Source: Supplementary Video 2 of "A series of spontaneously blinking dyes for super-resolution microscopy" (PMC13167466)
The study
The authors make a set of far-red dyes that switch on and off by themselves, attach them to proteins, DNA or RNA, and test which suit single-molecule localization microscopy (SMLM) or fluctuation-based imaging in fixed and living cells.

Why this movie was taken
It tests one dye, JF630b, for SMLM in living cells. U2OS cells (human) stably express HaloTag fused to Sec61β, which marks the endoplasmic reticulum (ER), and are labelled with JF630b–HaloTag ligand. No other treatment is described. Cells were kept at 37 °C and 5% CO2. There is one panel. Each image is not a direct snapshot but is rebuilt from single-molecule positions collected over about 5 s (about 1,470 camera frames), giving 0.2 Hz. The purple-to-yellow colour scale is not explained; brighter probably means more localizations. The printed clock runs from 0 to 335 s. Scale bar 1 µm.

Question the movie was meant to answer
How does the ER appear in a living cell when imaged by SMLM with this dye, and what, if anything, changes in it over time?

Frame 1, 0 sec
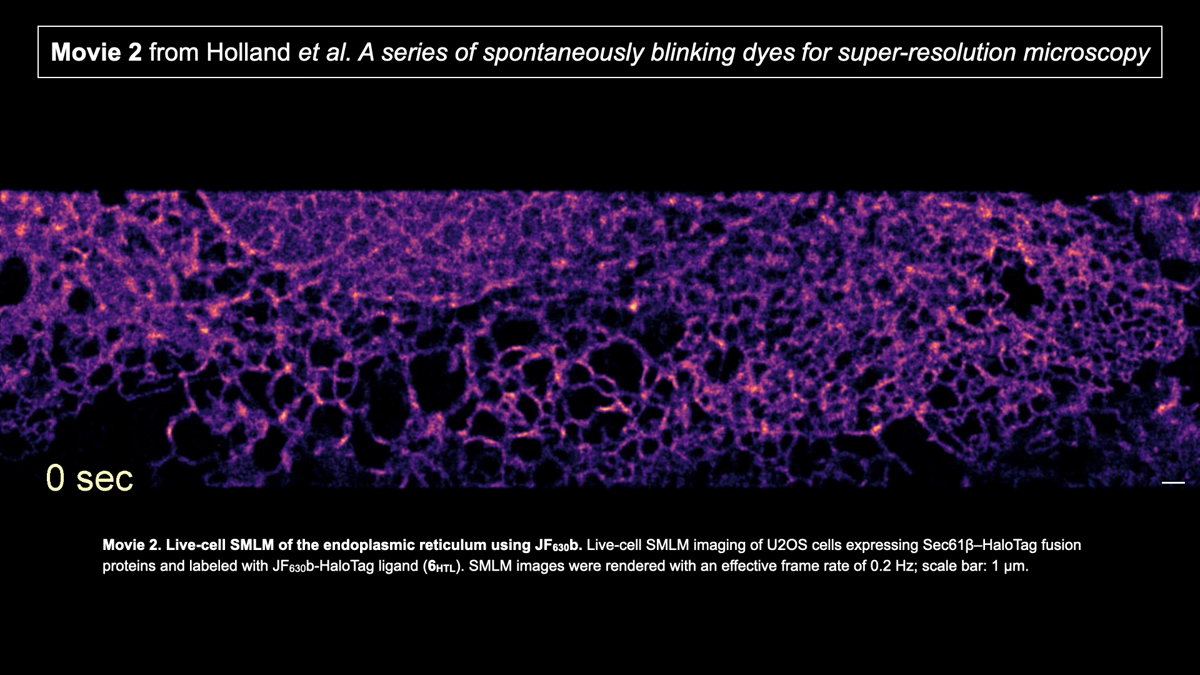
The endoplasmic reticulum (ER) of these U2OS cells is one continuous membrane system that makes and folds proteins, makes lipids and stores calcium. It takes the form of flat sheets and thin tubules. Sec61β, a small tail-anchored subunit of the protein translocation channel, sits throughout this membrane, so localizations of JF630b on its HaloTag map where ER membrane is, not how actively it translocates protein. In other work, reticulons curve the membrane into tubules, atlastins fuse them into three-way junctions, and microtubule motors or growing microtubule tips pull out new ones. The movie asks whether the dye's spontaneous blinking can resolve this remodelling in living cells.

At the start, the ER is extended and well connected. Toward the lower, more peripheral region, tubules meet at three-way junctions and enclose open polygons, some over a micrometre wide. On the other side, the membrane forms a denser, nearly continuous layer, probably sheets, tightly packed tubules or ER close to the nucleus. Rounded gaps in it probably hold other organelles, and the large empty area at the lower left is either ER-free cytoplasm or outside the cell. Brighter spots may be junctions or membrane that stayed put, since each image sums about 5 s and moving tubules would smear.

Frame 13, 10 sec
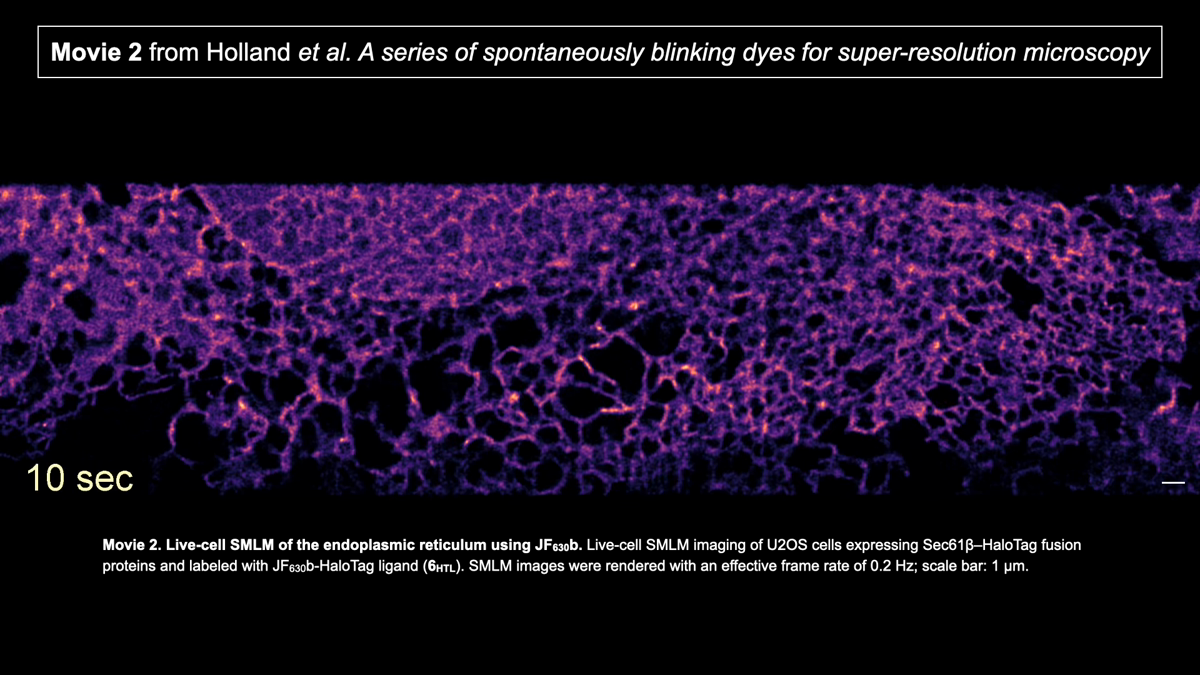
Within ten seconds the ER rearranges its peripheral tubules while its overall layout holds. Beside the dense layer, a curved tubule separating two large polygons is lost by 5 s, leaving a short stub, and the openings run together. This looks like a tubule detaching or retracting, though it could also have slid along its neighbours or moved out of focus. Next to it, two small stacked rings become simpler, with one clear ring left by 10 s, while the large polygon below first widens and then looks narrower, with redrawn walls. In other work, small polygons close when junctions slide together and opposing tubules fuse. Here that is a guess, because each image sums about 5 s and hides intermediate steps.

Other membrane stays put: a short, straight, densely localized tubule in the large central polygons persists throughout, perhaps held by microtubules or contact sites. The dense layer keeps its smooth curved border, so it may include nuclear envelope, where Sec61β can also reside.

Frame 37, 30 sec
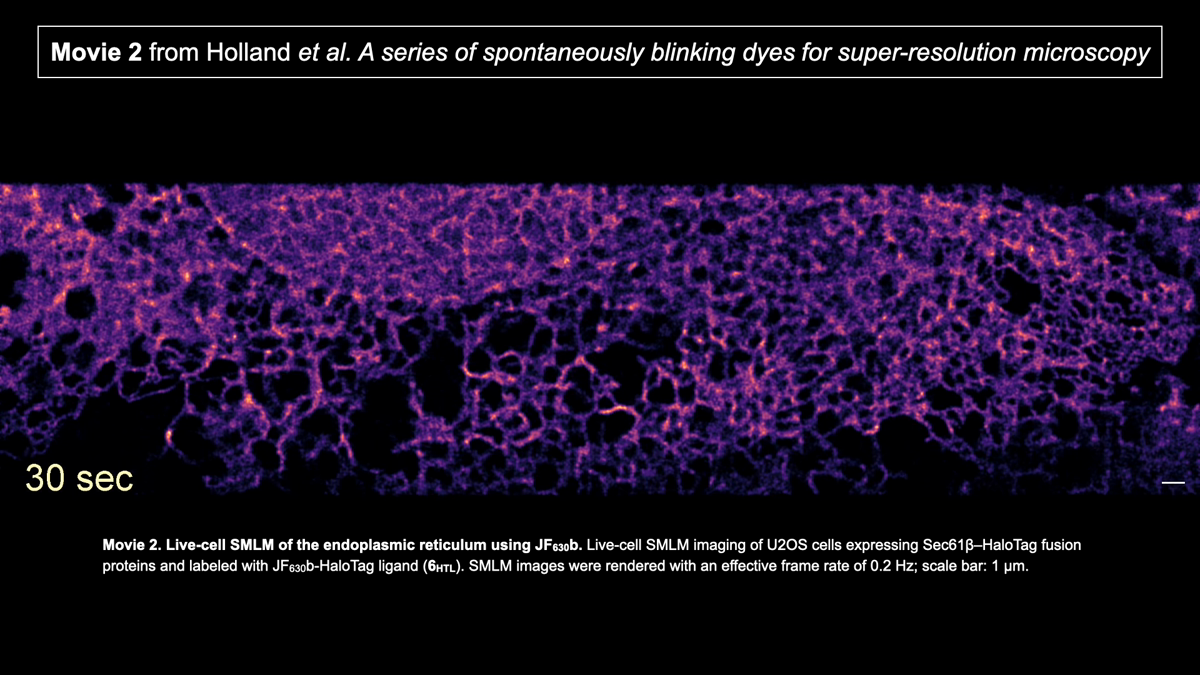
The ER keeps remodelling its peripheral tubules around more stable membrane. Beside the dense layer, two neighbouring openings enlarge and change shape while the tubule between them shifts and bends. It is clear at 20 s, but by 30 s its upper part is faint, so it may be detaching, moving out of focus or moving too fast to be captured in 5 s. The small dense patch at its base persists throughout, probably a tiny sheet or cluster of junctions anchoring several tubules.

Farther along, new walls split the large central polygon into smaller ones. This points to tubules growing or sliding in and fusing, so the network gains loops as well as losing them.

In the dense layer, strands and loops stand out against a diffuse background and are redrawn between images, while the border stays put. This fits mobile tubules lying over a flat membrane, possibly nuclear envelope, though sparse localizations could also alter the pattern. The rounded gap at the far left persists, as expected if a slow-moving organelle fills it.

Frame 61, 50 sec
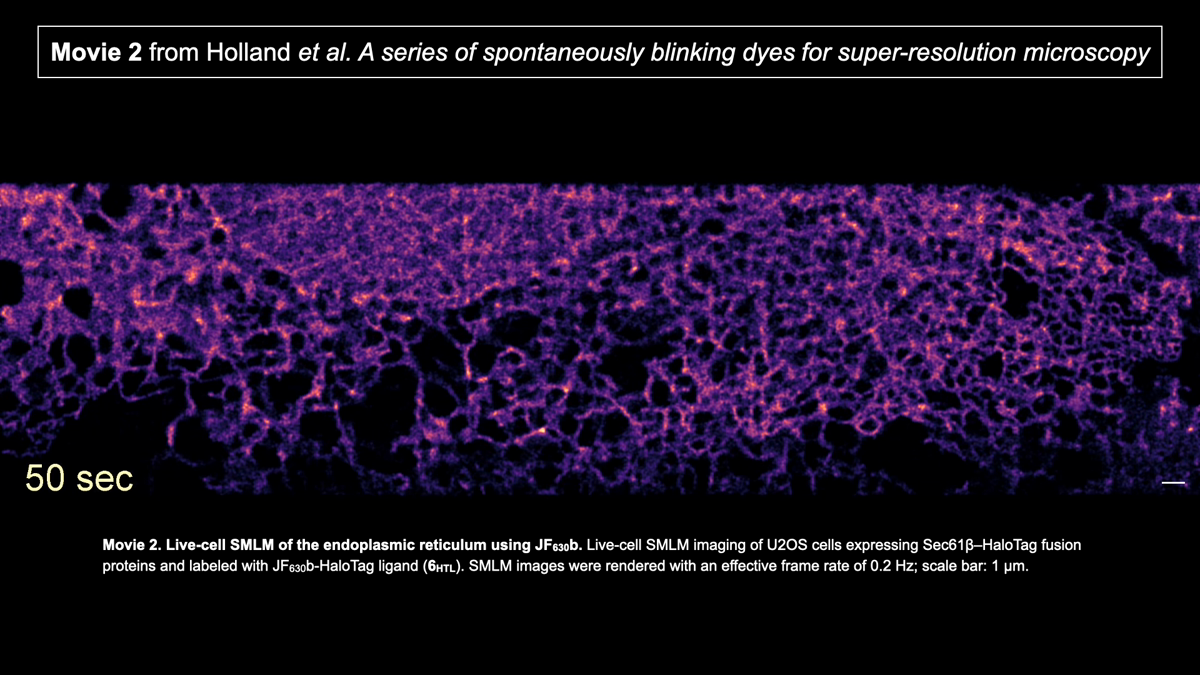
The ER keeps subdividing its peripheral network, and some membrane that looked anchored proves movable. The tall opening below the dense layer is crossed by membrane from 40 s and is divided into smaller openings by 50 s. A tubule growing in or sliding across and fusing would do this. The short, straight tubule in the central polygons stays dense to 35 s, but by 40 s thinner strands occupy the area and cut the polygon beneath it. My earlier idea of lasting anchorage therefore holds only for tens of seconds.

At the edge of the large empty area, a thin hooked tubule persists with a blunt end that stops about half a micrometre short of the neighbouring junction, with at most a faint trace between them. It is either a free tip or a link too sparsely sampled to show.

In the denser membrane at far left, a gap cut off by the field's border is broken up by membrane at 40 s, then reopens larger by 45 s as the gap beside it shrinks from about 1.3 to 0.6 µm² by 50 s. One unlabelled organelle pushing in, with ER moving into space beside it, would explain the pair. Strands over the putative nuclear envelope become less distinct, consistent with overlying tubules moving away, blurring or being unevenly sampled.

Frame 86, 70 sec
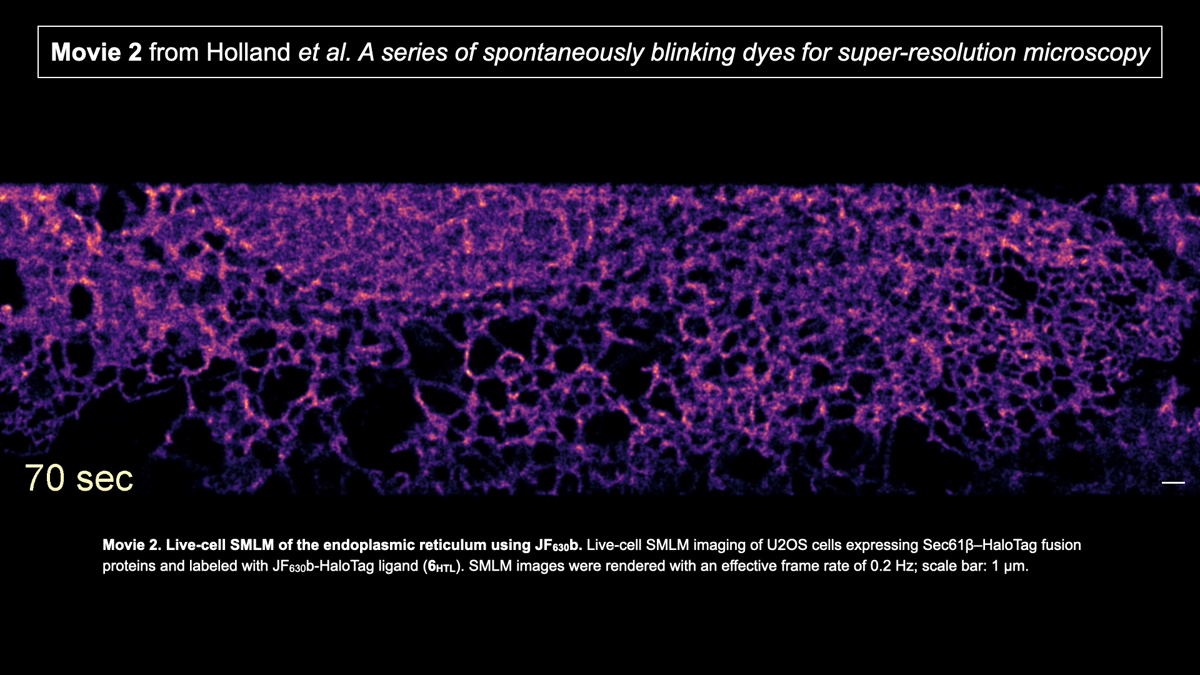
The ER keeps exchanging tubules and loops without losing its overall connectivity. Below the dense layer, the membrane resolves into a group of separate polygons, and a roughly triangular one beside the bright tubule, already outlined at 50 s, persists to 70 s. Persistence across several images suggests real three-way junctions rather than chance localizations. The large polygon alongside stays open as its neighbouring wall, nearly upright at 60–65 s, becomes oblique by 70 s. Its junctions have probably slid or been pulled, though one tubule could have replaced another. The dense patch at its base now looks less compact, perhaps as a small sheet or junction cluster opens into tubules, so it too may be only a temporary anchor.

Over the putative nuclear envelope, curved strands stand out again at 70 s while the border holds. Their earlier fading was therefore reversible, consistent with mobile overlying tubules or uneven sampling. At far left, the two upper gaps keep trading space: the smaller shrinks to about 0.2 µm² by 65 s and is no longer distinct at 70 s, while its neighbour grows to about 2 µm². The slower gaps nearby change outline only slightly, as expected if slow-moving organelles occupy them.

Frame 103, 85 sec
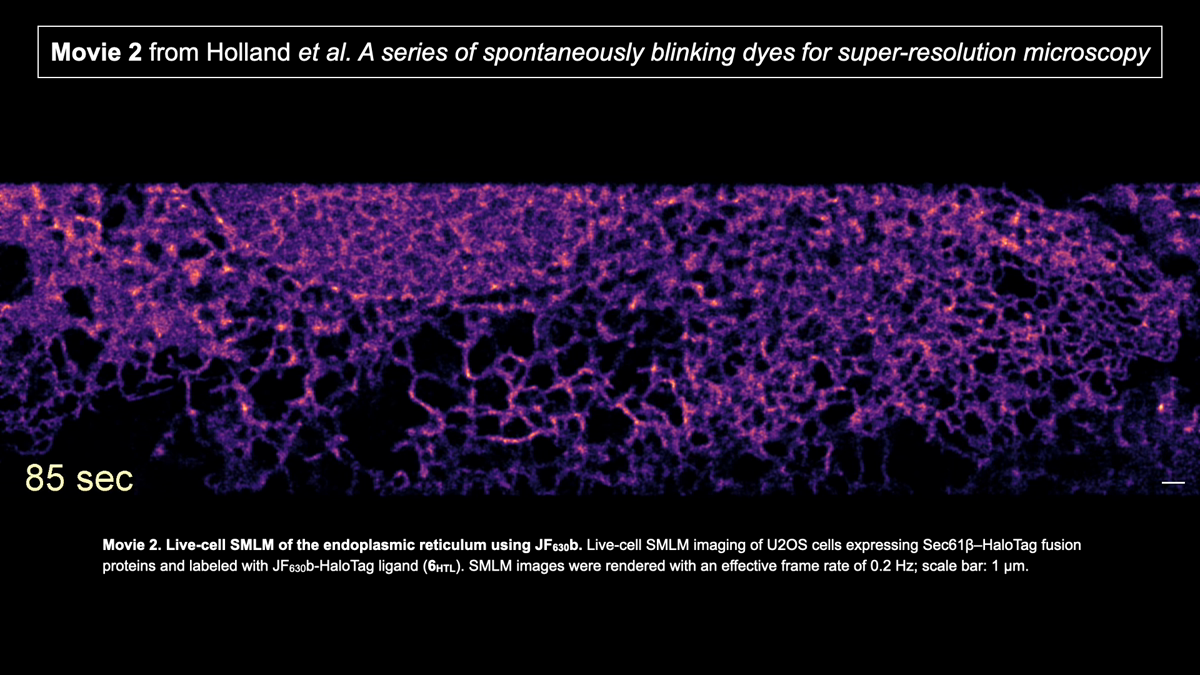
The ER keeps reshaping both its dense membrane and its tubules. At far left, an oblique strand crosses the upper gap at 75–80 s, leaving a slit on one side, and by 85 s only a compact oval of about 0.8 µm² remains as membrane spreads in. I had suggested that slow-moving organelles filled the gaps here, but this one could be a deformable organelle leaving, or simply a gap in the ER. The oval gap below it persists, while the gap at the field's edge enlarges from about 1.9 to 2.8 µm².

Beside it, the narrow ER-free slit along the oblique edge of the putative nuclear envelope, visible from the start but nearly closed by 70–75 s, reopens by 80–85 s. Adjacent ER has probably drawn back again, and the slit's return to the same line supports a separate membrane there.

At the large empty area, the wall of the polygon below the upright tubule thins to a broken trace by 85 s, leaving a patch that looks almost isolated. The tubule may be retracting, or its link may be too sparsely sampled. In the central network, long, continuous tubules now frame the polygons. A densely localized one along their lower side recurs from 75 to 85 s, suggesting membrane that moves little within each 5 s image.

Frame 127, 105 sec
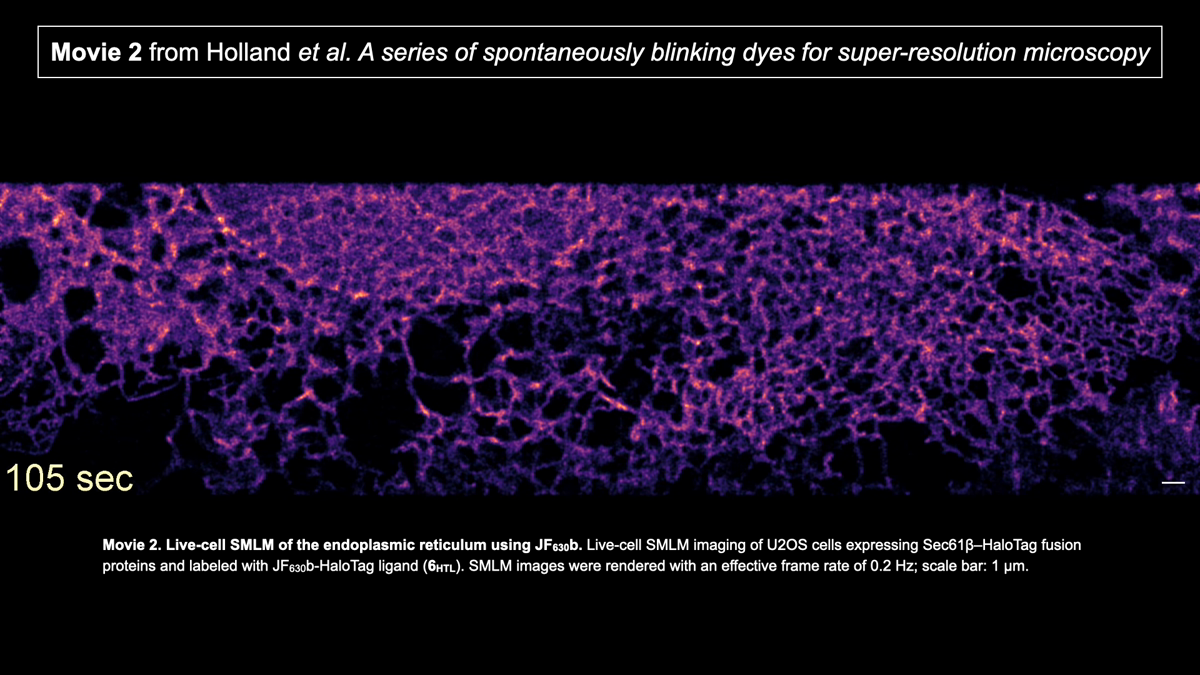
The ER reverses a recent local change, so spaces in this network can close and reopen within tens of seconds. At far left, the upper gap widens again from 90 s and is a rounded hole of about 2 µm² by 95 s. Below the persistent oval gap, an irregular opening also becomes round by 100 s, and the gap at the field's edge grows to about 3.6 µm². Smooth, rounded outlines favour unlabelled organelles pressing into the ER, perhaps moving through the focal plane. I should therefore not read the upper gap's earlier shrinkage as a lasting departure.

At the large empty area, a sparse strand runs from the almost isolated patch to the upright tubule at 90–100 s and is dense and continuous by 105 s. The patch was therefore probably never detached; the tubule between them was thin, mobile or poorly sampled.

In the central network, the lower tubule remains in place to 105 s, with its densest stretch shifting along it, so this edge is unusually stable for its surroundings. Beside it, tubules frame two large, stacked polygons that keep a shared wall through 105 s.

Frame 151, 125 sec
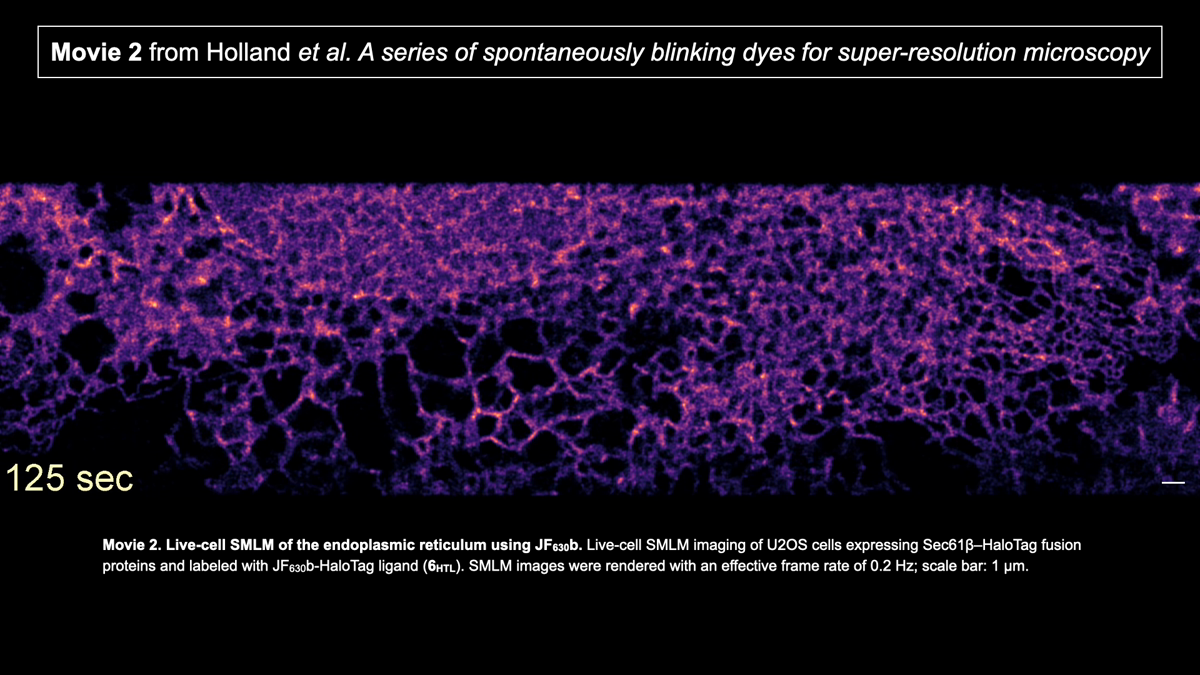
The ER sends a tubule across an opening in its central network. The two stacked polygons there keep their shared wall, but in the large opening beside them a tubule hangs part of the way down at 115 s, reaches the far side by 120 s, and stands as a nearly upright wall about 2.7 µm long at 125 s. Seeing it partly extended first favours growth and then fusion, although a sliding tubule could look similar. In COS-7 cells, new tubules grow at about 1 µm/s (PMC11494354), fast enough to complete such a crossing within one 5 s image. Nearby, a short, densely localized oblique tubule lasts to 110 s but is gone by 115 s, when open polygons occupy its place. Another group of polygons acquires dense walls by 120–125 s, so some dense stretches are temporary, perhaps where tubules briefly pause.

At far left, neighbouring gaps behave differently: a squarish one flattens and shrinks as membrane closes in, the one below becomes rounder and stays open, and the gap at the field's edge expands from about 3.6 to 4.9 µm². Separate organelles moving or changing shape would explain this better than a general retraction of ER. Beside the large empty area, the upright tubule keeps its sparse link to the membrane below.

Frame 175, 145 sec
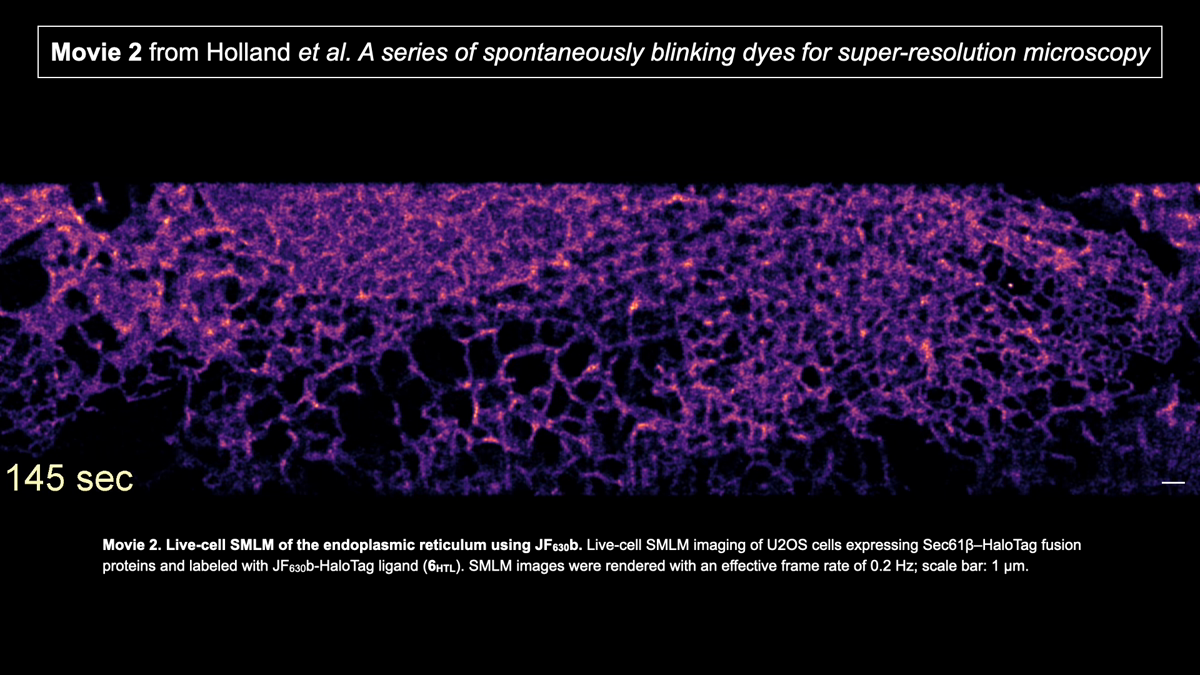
The ER pushes membrane into a space that had looked occupied. At far left, the lower rounded gap is indented by a strand from 130 s, becomes hook-shaped by 135 s, and is divided by a straight strand by 145 s. A tubule or sheet edge has probably grown in as an organelle left or changed shape, so the gap's roundness at 125 s did not mean lasting occupation. The large gap at the field's edge stays open at about 5 µm², while a narrow slit opens above it by 145 s. Nearby, straight, densely localized strands cross at 135 s but lose definition by 140 s; they may be tubules briefly aligned along microtubules.

At the far right, the ER-free cleft between the fine network and the neighbouring dense membrane keeps roughly the same area through 145 s, as it has since the start, although its outline shifts. Such a lasting gap fits a border between two cells better than a local retraction, but no cell-edge marker confirms this.

Centrally, the upright tubule between the tall openings is interrupted at 140 s, and by 145 s it is shorter and kinked, with a dense lower part still standing. New strands divide the opening beside it, suggesting that its junctions slid rather than that it simply detached. By contrast, the hooked tubule beside the large empty area persists.

